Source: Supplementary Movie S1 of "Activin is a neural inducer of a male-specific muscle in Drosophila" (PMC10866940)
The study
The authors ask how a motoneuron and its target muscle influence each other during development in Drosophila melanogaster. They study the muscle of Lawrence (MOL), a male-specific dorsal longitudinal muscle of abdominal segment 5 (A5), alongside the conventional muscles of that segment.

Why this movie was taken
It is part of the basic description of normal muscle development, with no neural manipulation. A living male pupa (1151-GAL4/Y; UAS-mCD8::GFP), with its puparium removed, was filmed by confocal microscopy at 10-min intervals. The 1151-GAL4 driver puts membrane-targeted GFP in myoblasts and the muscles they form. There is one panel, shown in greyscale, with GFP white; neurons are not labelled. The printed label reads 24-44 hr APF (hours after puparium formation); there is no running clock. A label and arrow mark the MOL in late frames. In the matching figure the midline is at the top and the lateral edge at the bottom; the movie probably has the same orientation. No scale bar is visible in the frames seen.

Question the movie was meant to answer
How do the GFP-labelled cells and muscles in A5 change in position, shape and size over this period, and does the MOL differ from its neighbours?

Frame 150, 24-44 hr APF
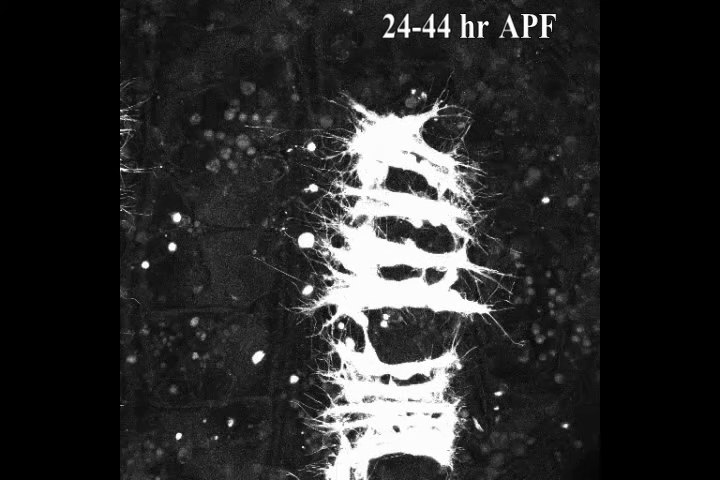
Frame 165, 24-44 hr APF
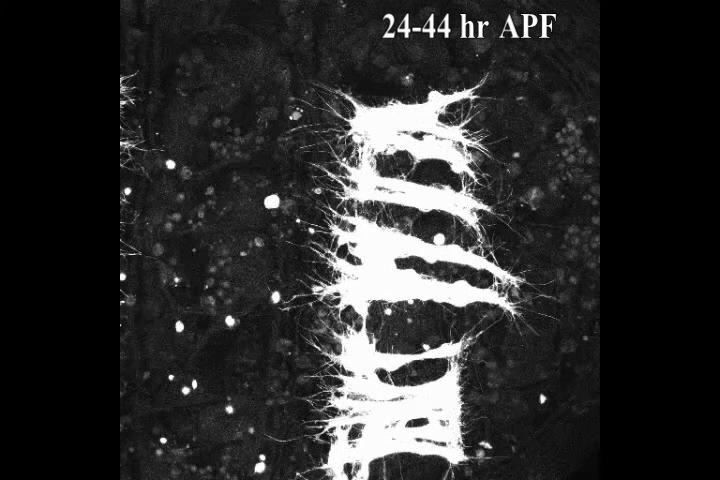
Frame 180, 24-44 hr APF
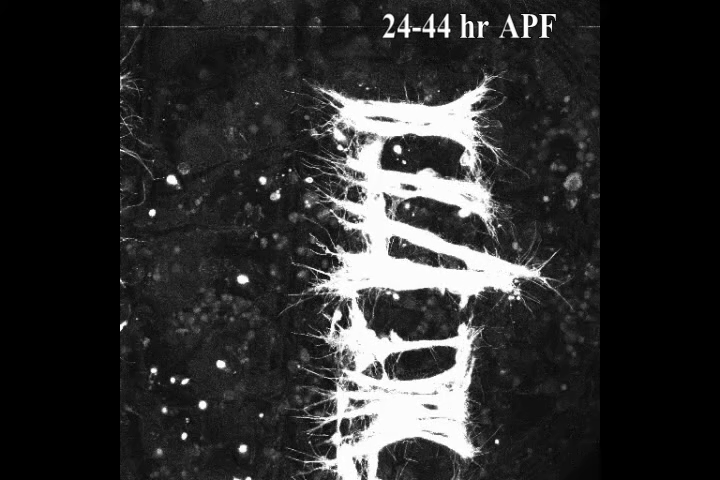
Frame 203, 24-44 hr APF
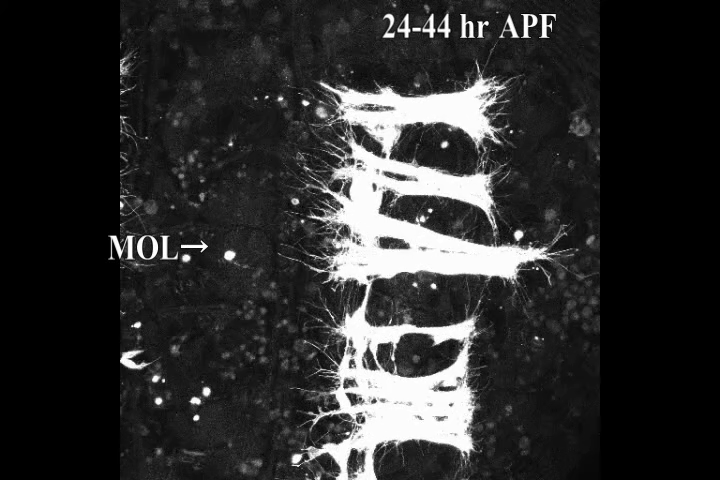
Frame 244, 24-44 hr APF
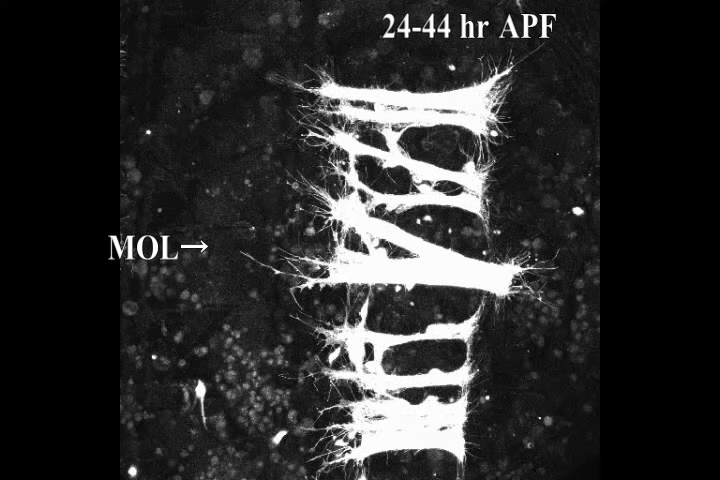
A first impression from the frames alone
MOL arises from two converging bars that join at one end and stay forked at the other. Frames show two separate bars outgrow their neighbours, converge at one end by about frame 180 and share a trunk, with a fork on the opposite flank still open at the end. The background describes one muscle and does not mention a two-strand origin. Male-specific size could come from pairing two fibre primordia as well as from adding more myoblasts to one. Inference: the strands may be two founders' myotubes fusing, one muscle splitting, or two closely apposed fibres; the saturated membrane signal cannot decide. The lasting Y may be particular to this animal.

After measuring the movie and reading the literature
Male-only fly muscle forms from several fibres
In one filmed male pupa the male-specific abdominal muscle forms as two bars that meet at the rear end and stay forked at the front, which fits published reports that this muscle is normally a bundle of about three to five fibres.

What cannot be tested comes first. About half of the muscle pixels in this movie are saturated, and there is no z-stack, nuclear label or exchange test. The movie therefore cannot show whether the two bars stay separate cells or fuse.

The observation itself is real, in 1 of 1 muscle filmed. Between about 30 and 32 h after puparium formation two neighbouring bars grow past the posterior edge of the other muscles. Near their posterior tips the gap shrinks from 34 px at frame 154 to 2 px at frame 180 and is closed at 184, while the tip is still advancing, so drift does not explain it. The anterior ends remain apart to the end. Farther forward the gap closes later but unevenly, and anterior drift after frame 203 confounds it, so I do not claim a zipper. Nor are the bars clean at first: they open out of a bridged, perforated sheet.

Other animals give partial support. In the two other normal males the muscle shows lengthwise strands by eye, but the axon is visible in the muscle channel and an automatic strand count was inconsistent. The fork lasted to the end in neither; Movie 2 has only passing anterior prongs. In one silenced male, two bars lean together posteriorly before the muscle is lost. The shape is not peculiar to this muscle either: the dorsal-most conventional pair in the main movie looks similar.

The core idea is already printed. The source paper names 'the two myotubes comprising the MOL', counts nuclei per MOL fibre, draws the muscle as three bars, pictures this very fork in Fig 2C-F and notes that some MOLs look split into bundles, varying between individuals. PMC8316392 counted 4.2 +/- 0.2 fibres per MOL, range 3-5, in five D. melanogaster males, with one founder per fibre.

The best explanation is a normal multi-fibre muscle whose fibres share a posterior end and splay anteriorly in this individual. That the bars are separate fibres is inferred from those published counts, not seen here. Fusion into one syncytium, or one myotube with a hole, is less likely but not excluded. All that is left as new is a description, in one animal, of the bars meeting posterior end first. It is a small note, not a finding.

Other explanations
1. Fusion of two myotubes into one syncytium: about 6%. For: trunk looks continuous. Against: that region is saturated; adult MOLs keep several rows of nuclei. Not excluded by any test here.
2. One myotube with a hole, or splitting: about 5%. For: early bridges, shared anterior mass, and a gap at x=450 that widens from 4 to 22 px over frames 150-158 as the sheet opens. Against: the posterior gap closes after frame 154.
3. Fibres at different depths only overlapping in projection: about 4%. No z-stack, so not testable.
4. The Y as a feature of MOL formation in general: not supported. Lasting fork in 0 of 2 other normal males; in the main movie the dorsal-most conventional pair has a similar shape (1 animal, by eye); Fig 1 legend reports individual variation.

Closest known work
PMC8316392 (opened), nearest: D. melanogaster MOL made of several multinucleate fibres, one founder each, 3-5 per MOL (mean 4.2, N=5), varying within species. Same: multi-fibre origin and variation. Differs: fixed adults, no time-lapse, no order of joining.
PMC10866940 (source, opened): reports and pictures the multi-myotube MOL.
PMC2734059 (passages): adult abdominal muscles as multi-fibre arrays with a founder pattern; not MOL-specific.
PMC7190187 (passages): founder number sets number of adult abdominal muscles; not MOL-specific.
Currie and Bate 1995: seen only as a reference, not opened.
Left as new: at most the wording that the two bars meet posterior end first, in one animal.

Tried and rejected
Seam search in the dimmer trunk, frames 300-446: none resolved, uninformative because of saturation. Notch tracker: picked up gaps to other muscles, rejected except for tip positions. Peak-based strand count in Movie 2: inconsistent (none to five peaks per column, neighbours included), not used as a fibre count. Continued zippering forward of the tips: withdrawn, non-monotonic and confounded by drift. A search for myotube merging in fly pupae returned nothing that bore on it. Correction: the first draft misordered the x=480 gaps and gave 19 px instead of 12 px for x=450 at frame 188.

